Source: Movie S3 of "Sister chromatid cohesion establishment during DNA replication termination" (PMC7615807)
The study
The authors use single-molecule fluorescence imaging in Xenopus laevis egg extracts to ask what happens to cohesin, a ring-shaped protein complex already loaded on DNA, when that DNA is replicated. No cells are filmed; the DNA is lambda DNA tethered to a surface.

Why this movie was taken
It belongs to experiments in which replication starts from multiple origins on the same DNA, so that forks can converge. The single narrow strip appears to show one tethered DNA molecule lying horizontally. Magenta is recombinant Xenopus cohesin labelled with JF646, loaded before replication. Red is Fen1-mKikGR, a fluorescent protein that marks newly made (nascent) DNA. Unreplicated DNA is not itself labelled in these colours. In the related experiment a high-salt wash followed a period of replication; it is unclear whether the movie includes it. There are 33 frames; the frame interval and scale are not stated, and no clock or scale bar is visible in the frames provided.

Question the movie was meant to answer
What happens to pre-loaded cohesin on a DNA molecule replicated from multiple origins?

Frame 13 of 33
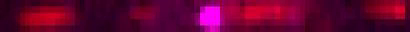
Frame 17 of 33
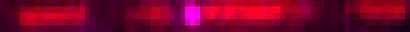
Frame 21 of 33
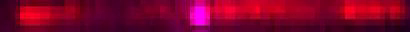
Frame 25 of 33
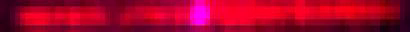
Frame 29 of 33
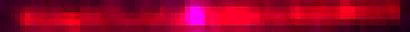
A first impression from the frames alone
Cohesin is pushed and compacted by one fork, then kept at the probable convergence site. Seen: over frames 14-17 the cluster moves left and narrows as Fen1 fills in behind it. A second tract reaches its other side at frames 19-20, and again by frames 23-25. The cluster stays bright to frame 33. Inference: one fork pushes, the opposing fork confines, and the rings survive the meeting. This suggests that termination could be where mobile cohesin is passed to sisters, rather than each passing fork doing it. Topology is not shown, and saturation could hide partial loss.

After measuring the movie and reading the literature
Copying machinery shoves cohesin to fork meeting point
On one DNA molecule, a cluster of cohesin rings moves about 4,000 base pairs with an advancing replication fork and stays where a second fork arrives, which is the main finding the source paper already reports, using this same molecule.

Three things cannot be tested in this movie: where the replisomes meet (they are unlabelled), how many rings are present (saturated display), and whether both sisters are held. The paper tests these with other molecules.

What is seen is one cluster on one DNA. Its centre moves from x=223 in frame 5 to 191 in frame 17, then settles near 197. The outer edges of the outer nascent-DNA tracts hold still during the fast step, so this is not drift. From frame 10 the middle tract advances in step with the cluster's right edge. Nascent-DNA signal then grows on the left flank, dips in frames 21-22, and is strong on both sides from frame 23. The cluster stays bright to frame 33.

Several measurements go against the simplest reading. Leftward motion begins while the visible tract edge is still 14-25 pixels away. The cluster drifts back about 9 pixels in frames 17-23. Signal falls about 15%, which saturation makes uninterpretable. Two smaller cohesin spots disappear. Some diffusion is therefore likely to accompany pushing.

The narrowing at half-maximum, from about 24 to 16 pixels, is measurable, but the fainter wings do not clearly narrow. Movie S1 narrows with only one fork. Cohesin signal also declines in extract without replication. Compaction is not shown.

Other movies agree: pushing in S1 and S2, and retention in S4, where cohesin outlasts the replisome signal to the last frame while dimming. S7 could not be judged.

The source paper makes this case directly. Its text cites this movie for cohesin relocating to termination sites. Fig. 2A is this molecule, and the spot survives a high-salt wash that removes Fen1, so the first reader's main refutation test was run and passed here. Retention is a majority outcome: 63% of 40 and 87% of 24 events by tract, 58% of 43 and 51% of 45 with labelled replisomes; the rest are removed or move on. Sister-collapse tests then support tethering, and Fig. 4D draws the termination model.

Verdict: the movie was read correctly, and the finding is the paper's headline result. The nearest other papers I opened concern transcription moving cohesin. Nothing firm is left as new.

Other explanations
1. Drift or DNA contraction: outer tract edges do not follow the fast step. 0.03. 
2. Diffusion followed by trapping between tracts: the early motion before contact and the drift back in 17-23 allow a diffusive part, but 10-17 follows the tract edge. Sole cause 0.06; contributor plausible. 
3. Persistent unreplicated gap under the cohesin: Fen1 there is about 30 against 95-185 at the flanks, but red is near saturation at the spot because magenta contains red, so the movie cannot decide. Labelled replisomes disappear at such sites in other molecules (Fig. 2D-G; S4). About 0.1-0.15 for this molecule. 
4. Narrowing without compaction: loss or bleaching of a weak left shoulder, or less diffusion blur. JF646-cohesin signal in non-replicating extract falls to about half in 30 min after bleach correction (fig. S3). S1 narrows from 35 to about 12 px with a single fork, so a second fork is not needed. About 0.65 against true compaction.

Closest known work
PMC7615807 (source, opened): nearest; same molecule, same claim, with counts, high-salt wash, bleaching steps and sister-collapse tests. Left as new: only the narrowing measurement, which is confounded. PMC5167347 (opened, passages): T7 RNA polymerase displaces and translocates human cohesin over several kb on DNA; no replication or convergence. PMC4929932 (opened, passages): transcription pushes yeast cohesin downstream without reloading; in cells, not replication. PMC10497406 (not opened, abstract only): conversion and de novo cohesion pathways. PMC7500940 (not opened, abstract only): fork collisions with nucleosomes in Xenopus extracts.

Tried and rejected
Rejected: drift (outer tract edges hold), exact repeated frames (none), total loss of the cluster. My first drift control, the two small spots, covers only frames 3-8 and was replaced for the fast step. The dark Fen1 notch was not read as a gap, nor excluded as one, because red saturates there. The one-frame dimming at 22 recovers at 23, so it is not ring loss; cause not tested. Faint cohesin streaks at two other tract edges (x 286 to 322 and 64 to 108) look like the same pushing but are near noise. Two small spots vanish near the time tracts start there, which goes against universal retention and fits the paper's removal and dissociation classes; two cases are too few for more. Not runnable from this file: ring counting, unsaturated intensity, and a sister-specific test.

